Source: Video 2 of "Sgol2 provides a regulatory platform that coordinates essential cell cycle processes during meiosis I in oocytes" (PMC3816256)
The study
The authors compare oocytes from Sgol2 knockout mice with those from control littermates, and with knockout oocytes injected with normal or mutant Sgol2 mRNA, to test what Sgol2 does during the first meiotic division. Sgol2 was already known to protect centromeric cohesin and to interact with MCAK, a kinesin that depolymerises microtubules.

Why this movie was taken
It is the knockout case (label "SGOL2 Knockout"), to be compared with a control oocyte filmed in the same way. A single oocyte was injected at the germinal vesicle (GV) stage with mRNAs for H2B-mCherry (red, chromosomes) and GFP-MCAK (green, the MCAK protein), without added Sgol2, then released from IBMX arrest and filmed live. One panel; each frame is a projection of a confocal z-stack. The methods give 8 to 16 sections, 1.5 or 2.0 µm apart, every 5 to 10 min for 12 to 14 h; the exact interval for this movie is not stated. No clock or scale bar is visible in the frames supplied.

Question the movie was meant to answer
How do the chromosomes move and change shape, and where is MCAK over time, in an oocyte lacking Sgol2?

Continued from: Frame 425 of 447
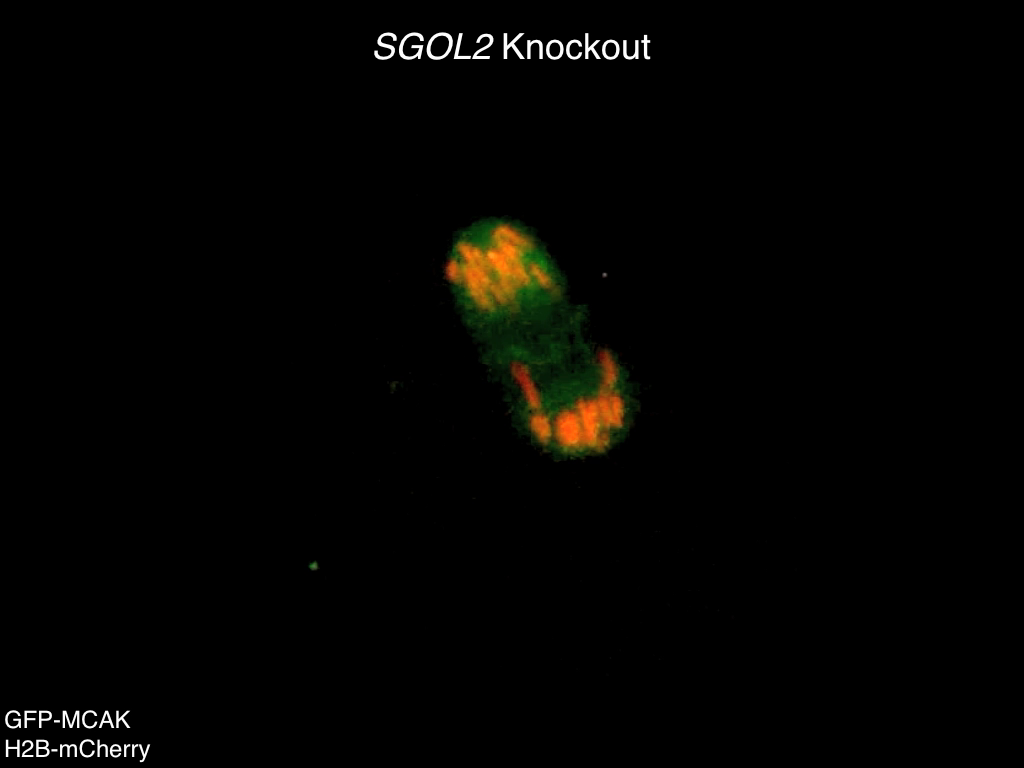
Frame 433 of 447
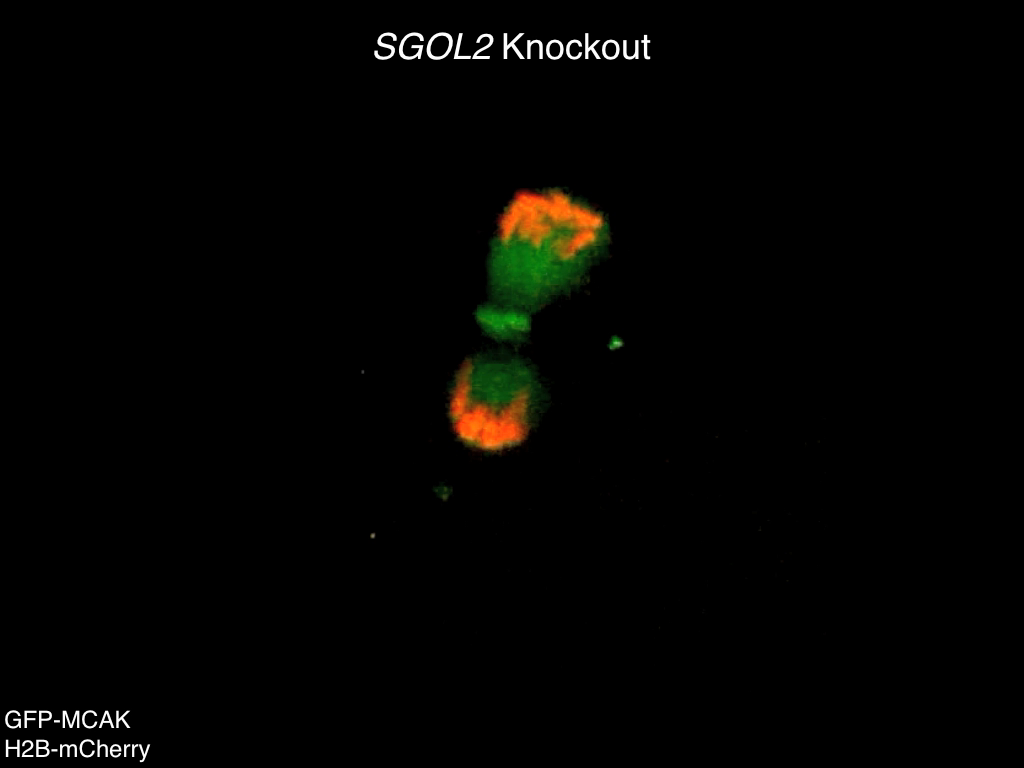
The oocyte has moved into late anaphase or early telophase and is probably beginning to cut off the first polar body. The two chromosome groups lie farther apart, packed as caps at opposite ends of a spindle that has turned and narrowed sharply at its middle. A compact GFP-MCAK band now crosses that waist, probably on microtubules bundled by a closing cleavage furrow into an early midbody. The same band forms in the control, so it does not need Sgol2 to be missing. The membrane is unlabelled, so completed cytokinesis cannot be judged.

The two trailing strands now join the side of their own group, like the rim of a cup, and no chromatin spans the waist. This favours long arms slow to disengage over chromosomes stuck in the midzone, so segregation looks less faulty than I suggested. Equal chromosome numbers and intact sister pairs remain unproven.

GFP-MCAK fills the half-spindles between the caps and the waist, and overlaps chromatin less than before, which fits chromosomes lying beyond the densest spindle rather than new binding. Discrete centromeric dots are absent, as they also are in the control at this stage.

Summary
The oocyte must pull homologues apart by attaching their kinetochores to opposite poles while chiasmata and arm cohesin resist. The file holds 54 distinct images, each repeated for about eight frames; at the stated 5 to 10 min each, it covers about 4 to 9 h. Chromatin first formed one territory with dense foci (1–25) as the injected mRNAs began to be translated. By 80, separate bivalents surrounded a faint GFP-MCAK haze, probably the early microtubule ball, and by 128 they had spread over its surface. From about 176 the haze became bipolar. By 224 central bivalents were stretched into parallel rods, probably under opposing kinetochore pull, while others stayed rounded and unaligned. Alignment remained incomplete through 296, then improved into a compact band by 353, with outliers at its edge. The homologues stayed joined as the spindle turned about 40° (353–409). Between 416 and 425, one imaging interval, they separated collectively, probably after separase cut arm cohesin. By 433 the chromosomes capped opposite ends of a spindle pinched at its waist, consistent with polar body formation beginning.

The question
Without Sgol2, the bivalents still moved onto a bipolar spindle and segregated. GFP-MCAK was diffuse in the spindle region, with small pole foci (289, 296) and then a band across the late-anaphase waist (433), but it never formed distinct centromeric dots, even on stretched bivalents. The control, filmed the same way, lacks clear dots in early prometaphase too, but carries them at bivalent ends once these stretch, and loses them after the groups part. Sgol2 mRNA restores bright dots in a knockout oocyte. The stretched stage (224–416) is therefore the telling one, and it supports Sgol2 recruiting MCAK to centromeres, as reported in mouse spermatocytes (PMC2652116). A weaker centromeric signal could still be missed. Stretch is less certain: a few traceable rods spanned about 0.3 to 0.4 of the spindle length (224, 241), against 0.2 to 0.3 in the control, but these are projections of one oocyte each. From separate bivalents to anaphase took about 44 images, against about 41 in the control, so no clear delay shows, though the intervals may differ. That lost centromeric MCAK causes the stretch is not shown here.

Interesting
1. GFP-MCAK forms pole foci and a waist band without centromeric dots (289, 433). The control and the rescued oocyte also form a waist band, and the control has pole foci, so these sites probably do not need Sgol2. The band may still be protein concentrated by constriction. Staining for pericentrin, tubulin and endogenous MCAK, with a GFP-only control, would test this.

2. A compact body still stood out at the band's edge shortly before anaphase (416, then 425). It may be an unstable attachment, but this need not mean a checkpoint weakened by losing Sgol2, because meiosis I in oocytes is reported to tolerate rare misaligned bivalents (PMC3898714). Confidence is low, because projection could mislead. Tracking kinetochores in 3D with Mad2 and securin reporters, in knockout and control, would test it.

3. Thin strands trailed at the flanks of a separating group, later forming a cup-like rim (425, 433). They could be long arms releasing slowly, or chromosomes with faulty attachments. I favour arms: no chromatin spanned the waist, and another knockout oocyte in the study also separates long, parallel chromosomes, while the control's groups are compact. Centromere labelling with faster imaging, then metaphase II spreads, would distinguish these and show whether sister pairs stayed intact.

